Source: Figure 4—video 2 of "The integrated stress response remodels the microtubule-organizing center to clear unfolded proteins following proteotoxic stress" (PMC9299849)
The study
The authors use mouse skin squamous cell carcinoma stem cells whose own eIF2α is replaced by a normal version (S51, ISR-competent) or one that cannot be phosphorylated at serine 51 (S51A, ISR-null). They test what the ISR does when the proteasome inhibitor bortezomib makes unfolded proteins build up, and after it is removed.

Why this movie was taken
It is a live microtubule assay in stressed cells; a companion movie covers unstressed cells. Left panel S51, right panel S51A, both labelled Bortezomib: 100 nM for 6 h, then washed out with 4 h recovery. Cells then got 13 µM nocodazole for 20 min to depolymerise microtubules, and it was washed out before imaging. Red is SiR-tubulin, a live dye that binds microtubules. There is no separate centrosome marker; the authors identified centrosomes in the first frame. Spinning-disk z-stacks, 1 µm steps, stated as every 2 s for 7 min; each panel has its own clock, ending near 6 min 50 s to 6 min 56 s. Scale bars 10 µm.

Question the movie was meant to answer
After nocodazole removal, where and when do microtubules form in each genotype, and do the two differ?

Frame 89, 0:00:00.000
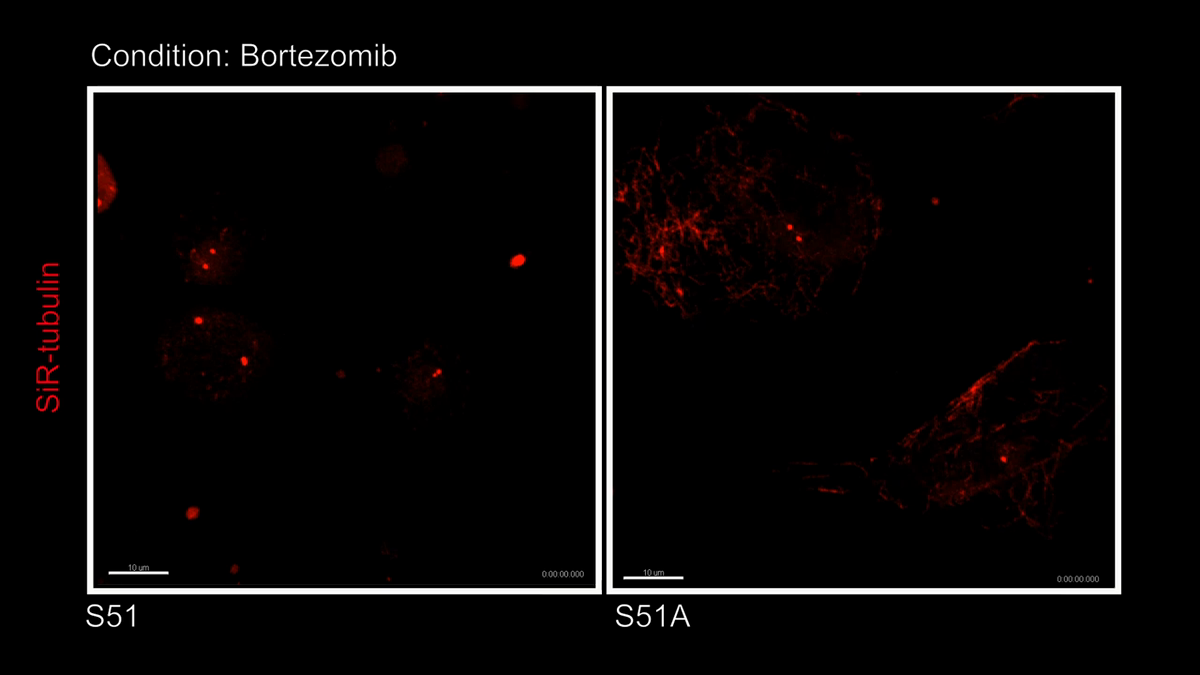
These squamous carcinoma stem cells build microtubules from αβ-tubulin dimers, normally nucleated largely by γ-tubulin ring complexes at the centrosome, with additional sites such as the Golgi. Nocodazole binds free tubulin and prevents its assembly, so dynamic microtubules shrink away; after washout, regrowth shows which sites nucleate first. Here the cells are also recovering from proteasome inhibition. S51 cells can phosphorylate eIF2α, which lowers general translation while favouring stress-response mRNAs; S51A cells cannot, and the assay asks whether that changes where and when microtubules form.

The genotypes already differ at the first time point. S51 cells have almost no polymer: SiR-tubulin marks one or two compact foci per cell, probably centrosomes holding drug-resistant or newly nucleated microtubules, over a faint cytoplasmic haze. One rounded S51 cell has foci about 10 µm apart, possibly separated centrosomes before mitosis. S51A cells instead contain many short, curved filaments through the cytoplasm, plus longer ones along one cell's edge, and most do not radiate from the bright foci. These filaments could have survived nocodazole or regrown away from centrosomes before imaging began; this frame cannot separate the two. SiR-tubulin is taxane-derived and can itself stabilise microtubules, though both genotypes received it.

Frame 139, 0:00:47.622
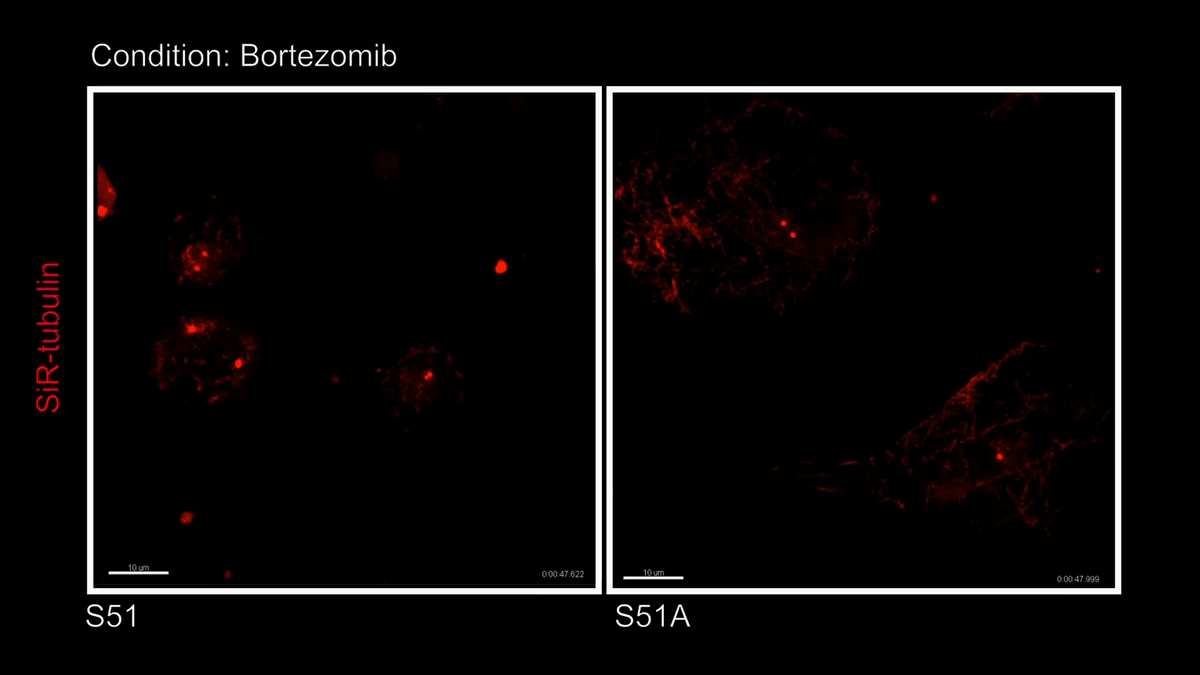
S51 cells have begun rebuilding microtubules as nocodazole's hold on free tubulin lifts. In the rounded cell, polymer gathers around one of the two foci, while short segments appear near the cell edge within about 20 s and strengthen through 48 s. The other two S51 cells follow more faintly, with more signal around their paired foci and short peripheral pieces. Centrosomal nucleation probably contributes, but the outer segments show no continuous link to the foci. They may grow from surviving seeds or non-centrosomal sites, or be parts of centrosomal microtubules too thin or dimly labelled to trace.

S51A cells keep largely the same scattered network, slightly dimmer, and no aster forms around their foci. The lack of net growth suggests that these filaments survived nocodazole or regrew before imaging, without telling which. The dimming could be bleaching or slight polymer loss. So far, the genotypes differ more clearly in starting polymer and net growth than in a strict centrosomal versus non-centrosomal split.

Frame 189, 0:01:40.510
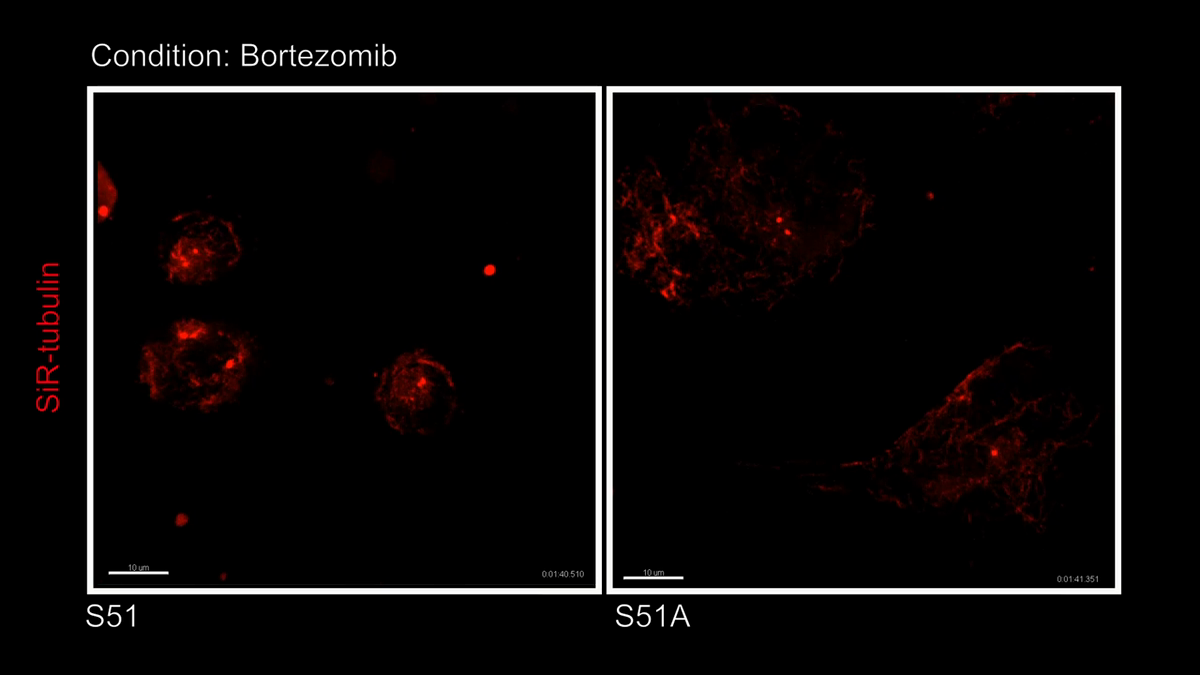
S51 cells continue net microtubule assembly, and all three now take part, roughly doubling to nearly tripling their signal since 0:48. Polymer thickens around the paired foci in the upper cell and around both foci of the rounded cell, more strongly at one, consistent with centrosomal nucleation, although no clear radial aster is resolved. Peripheral pieces lengthen and join into curved tracks along the edge of the upper cell and, from roughly 75 to 85 s, the right-hand cell. Microtubules growing in small, rounded cells probably bend along the cortex, so these arcs need not have been nucleated there. The dark interior of the rounded cell is probably a nucleus still excluding polymer, so its separated foci are not yet building a spindle.

S51A cells stop losing polymer and begin slow net assembly from about 1:00, gaining some 20-40% in signal by 1:40. In the lower cell a diffuse cloud of polymer gathers beside its focus, so its centrosome may be nucleating weakly, but growth occurs across the rest of the cell as well and no aster forms around either cell's foci. Thin filaments in the lower cell's extension fade meanwhile, through focus or local turnover. Thus both genotypes are now assembling, but S51 does so faster relative to its start and more strongly near its foci.

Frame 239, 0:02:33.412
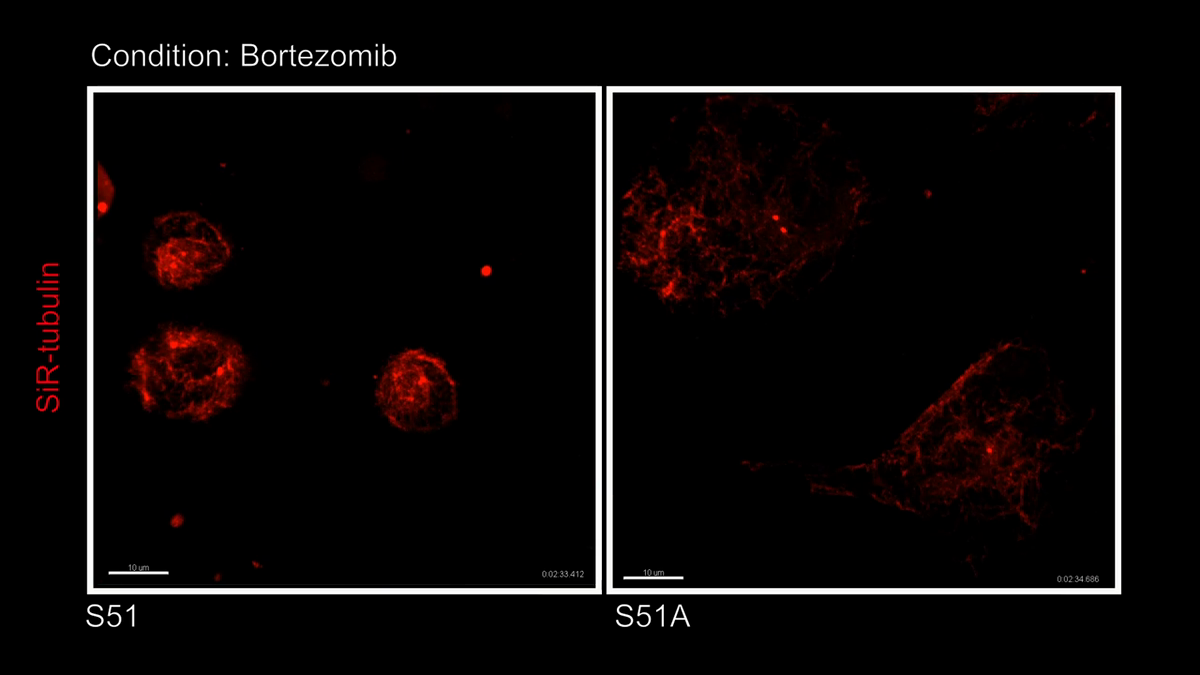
S51 cells have moved from patchy regrowth to a cell-wide microtubule network. In the rounded cell, polymer spreads from both foci and the outer patches until it nearly encircles the dark, probably nuclear region, and strands now reach the second focus. The upper and right-hand cells fill in around their foci while their cortical arcs become more continuous. As the surrounding polymer brightens, the foci stand out less. Free tubulin is probably adding to existing plus ends as well as new microtubules. Typical growth of several µm per minute could carry centrosomal microtubules across these small cells, so origin is harder to assign now than earlier.

S51A cells also keep assembling, but lag: their signal rises about 30-40% over this interval, against 80-95% in S51. The lower cell's filaments become denser and more connected around its focus and along its edge, and the upper cell's central network becomes clearer, still without an aster. The rise is steady in both cells, which favours real assembly over a focus change. Filaments in the lower cell's extension are visible again, so their earlier fading was more likely a focus change or turnover than lasting loss.

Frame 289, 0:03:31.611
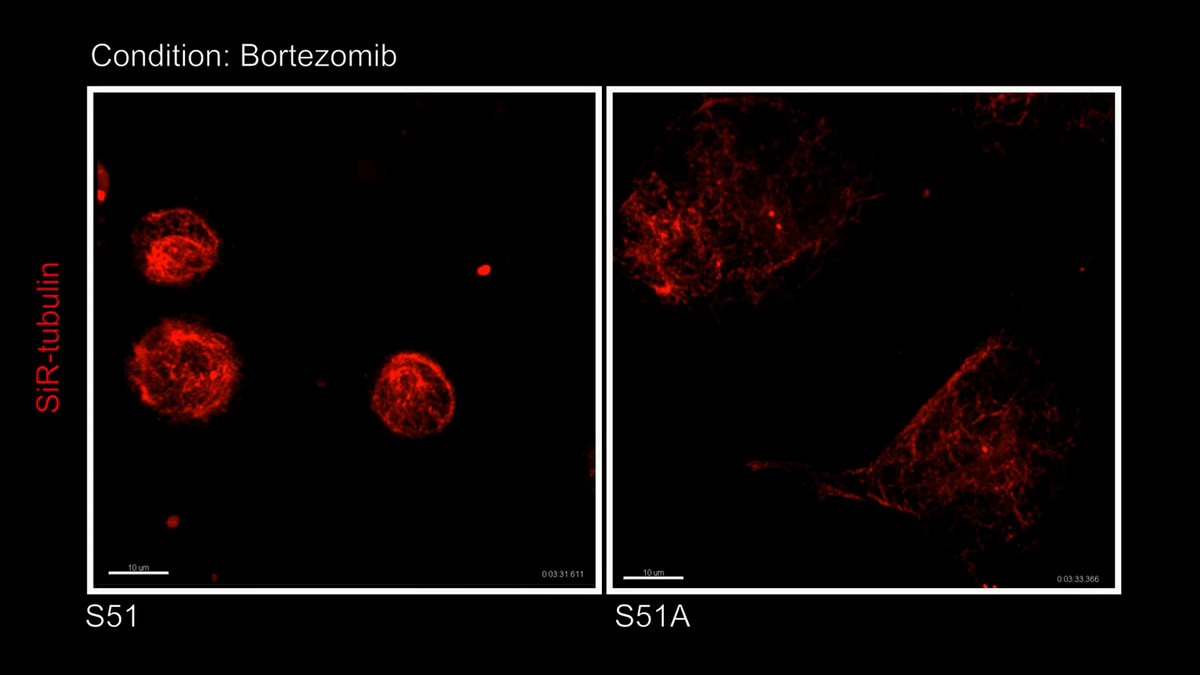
S51 cells are now thickening the network they have already spread through the cytoplasm. In the rounded cell, strands gradually cross the dark central region until only a small patch beside one focus remains. In a z-projection, this most likely means microtubules growing over and under the nucleus; nuclear envelope breakdown is possible, but no bipolar spindle forms between the foci. The upper cell packs polymer densely around its paired foci, while the right-hand cell consolidates a nearly continuous cortical rim. Growing ends probably bend along the cortex of these compact cells, and overlapping microtubules would brighten these tracks, as could continued dye binding.

S51A cells now assemble at a pace approaching that of S51: signal rises about 35-45% per cell, against 40-65% in S51. The lower cell gains longer filaments around its focus and more continuous tracks into its extension, the upper cell develops a curved track along its lower margin, and two S51A cells at the edge of the field begin to fill too. Some strands lie near the foci, but no dominant aster emerges. What differs from S51 is therefore mainly a lag and a scattered layout rather than an inability to polymerise tubulin; their flatter, more spread shape also makes their polymer look sparser.

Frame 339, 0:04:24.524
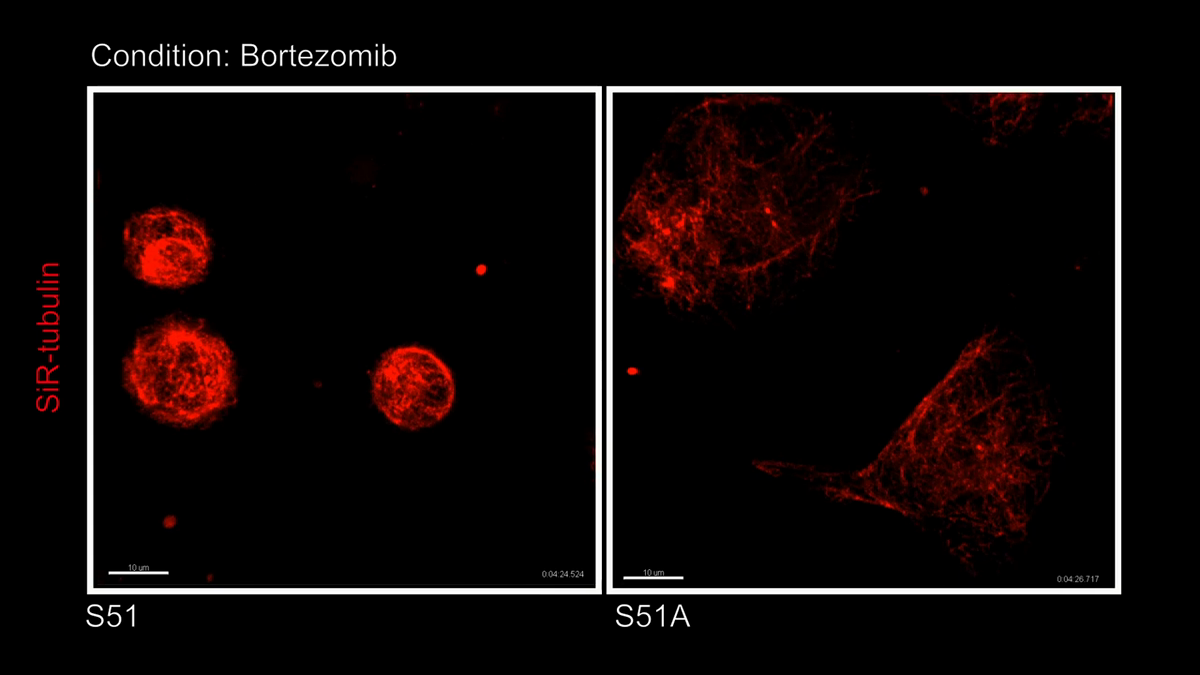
S51 cells are still adding polymer, now mainly by filling in a network that already spans each cell. In the rounded cell, short wavy strands build up across the centre without forming a bipolar array between the former foci, which favours microtubules passing over or under an intact nucleus. The upper cell keeps its densest polymer around the paired foci, and the right-hand cell's interior begins to catch up with its cortical rim. Such juxtanuclear concentration could matter after proteasome inhibition: in other cells, dynein carries misfolded proteins along microtubules to the centrosome, forming aggresomes. No cargo is labelled here.

S51A cells now regrow at a similar relative pace, about 30-35% in this interval. Filaments in the lower cell become longer, straighter and denser, while the outermost microtubules of its broad margin draw in by about 2-3 µm, perhaps an early sign of contraction, or simply turnover of the most distal filaments. The upper cell extends finer strands toward its edges. The foci blend into this mesh without organising a dominant aster, so elongation of existing, scattered microtubules probably contributes more than a burst of centrosomal nucleation.

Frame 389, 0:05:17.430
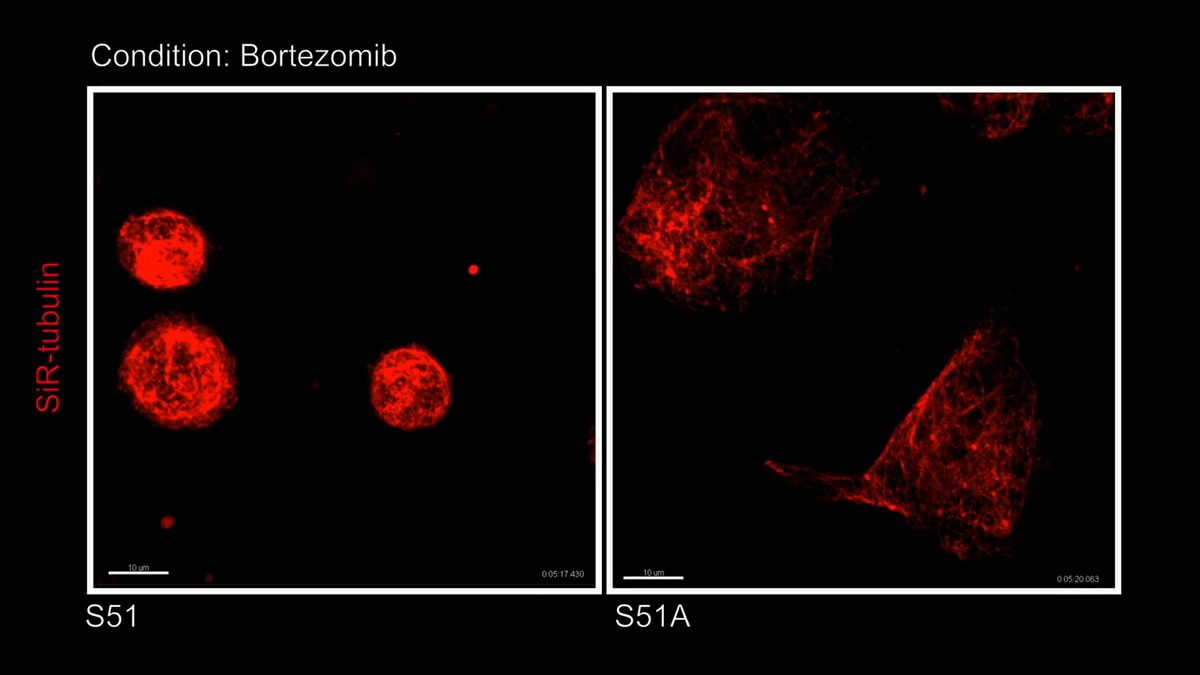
S51 cells are nearing a filled state: they still gain polymer, but more slowly, within an established network. The upper cell's dense juxtanuclear mass broadens and its strands merge, and the rounded cell thickens its wavy mesh by a similar proportion, still without a bipolar array. The right-hand cell gains least: its interior fills until its cortical rim no longer stands out, and its signal levels off in the last 10 s or so although little of it is saturated, so this cell may be reaching an assembly plateau. The upper cell's saturated mass could hide further gain.

S51A cells now gain proportionally more than S51, about 25-30% against 13-22%. The upper cell's filaments become longer and more continuous, yet its two close central foci, possibly a centrosome pair, still lack an aster, further evidence against a dominant centrosomal burst. In the lower cell, the extension's tip and the opposite broad margin both draw inward by about 2-3 µm, suggesting mild contraction. Packing may sharpen its mesh, but the rise in whole-cell signal points to continued assembly as well. In other cells, microtubule loss releases GEF-H1, which activates RhoA and actomyosin; lingering contractility is possible here, but neither is labelled.

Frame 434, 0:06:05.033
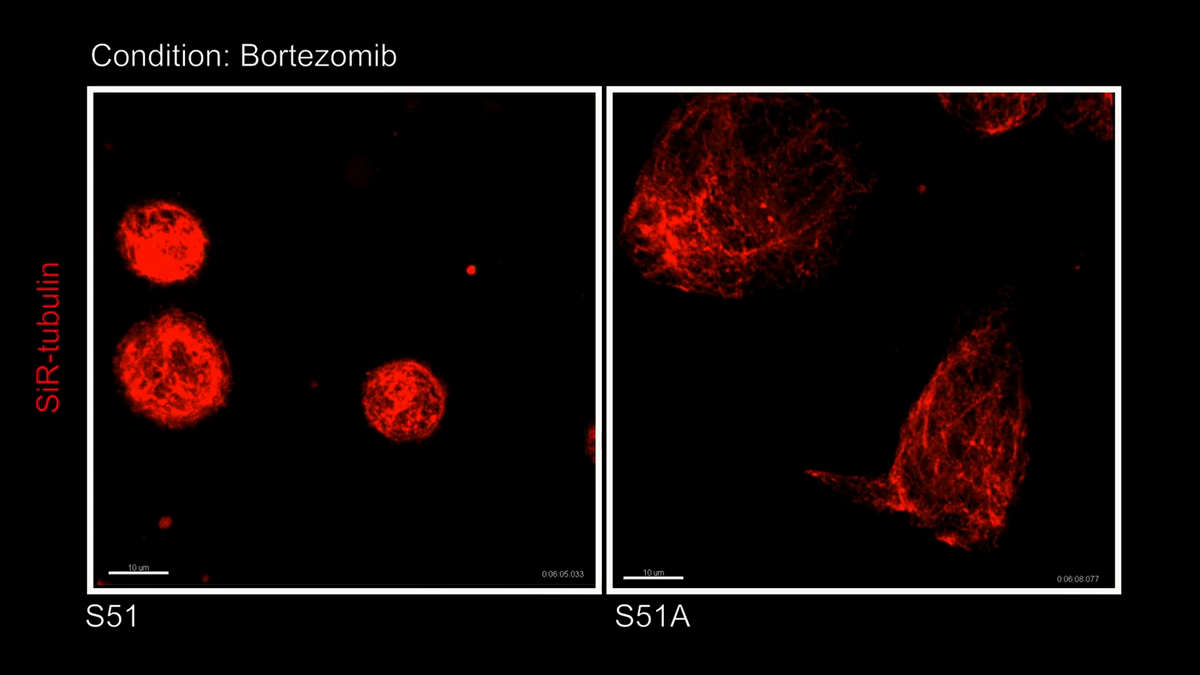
S51A cells are now changing shape while they go on adding polymer. In the lower cell, the extension's microtubule-filled tip withdraws about 7 µm toward the body, most of it in the last 15 s or so, while the adjoining edge moves inward and the filaments crowd into steeper, straighter tracks. This strengthens the case for contraction. The sudden acceleration suggests that an adhesion let go under actomyosin tension, although microtubules could also be pulling back inside membrane we cannot see. Regrowing microtubules should recapture GEF-H1 and ease contractility, so normal tail retraction or light stress is also plausible. The upper cell's lower margin draws in slightly and its edge cluster compacts. Compaction can brighten a cluster, but whole-cell signal in both cells also rises by nearly a fifth, which packing alone should not produce, so assembly or dye binding continues. The upper cell's paired foci still lack an aster.

S51 cells have largely stopped gaining: the rounded cell rises only slightly and the right-hand cell loses a little signal, consistent with a plateau, perhaps with some bleaching. Only the upper cell still brightens, and its saturation hides how much. The right-hand cell shifts about 2 µm while its mesh remains intact, perhaps because it is weakly attached.

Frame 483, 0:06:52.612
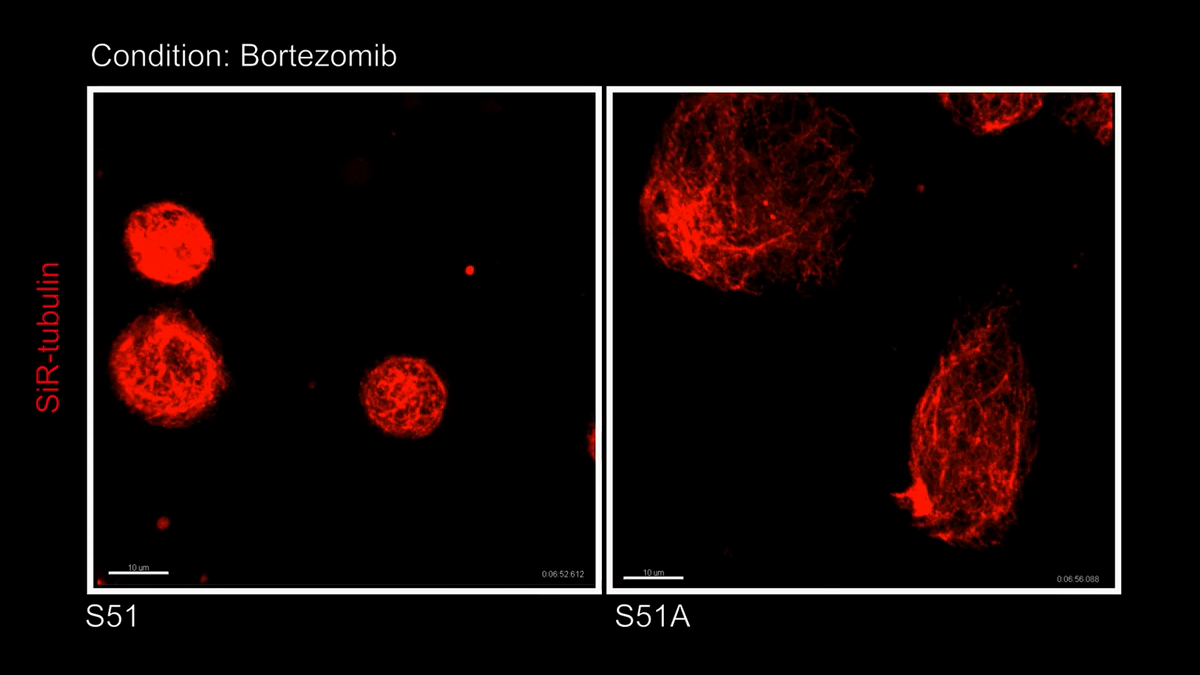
S51A cells spend the end of the movie contracting, while their signal still rises by about an eighth. The lower cell's extension withdraws about 15 µm into a stub, fastest in the first 25 s or so and then progressively slower. That decelerating recoil fits an adhesion letting go under tension, which probably comes from actomyosin. Its microtubules collapse into a dense knot at the extension's base, away from the central foci, so this brightness most likely reflects packing and buckling rather than a new nucleation site. The upper cell's edge also draws in about 3 µm as its cluster compacts, and its paired foci still have no aster.

S51 cells are flat in signal except the upper one, which still brightens although nearly half of it is saturated. The rounded cell keeps a dark region inside a ring of polymer, favouring an intact nucleus over envelope breakdown.

Overall, S51 cells went from almost no polymer to dense networks, a roughly 20-fold rise in signal, with early growth near their foci. S51A cells began with scattered filaments, lagged, then extended them throughout the movie, a roughly four- to sevenfold rise from their low near 0:48. Both genotypes can polymerise tubulin. Few cells and differing shapes limit the comparison, and the filaments' origins remain unresolved.

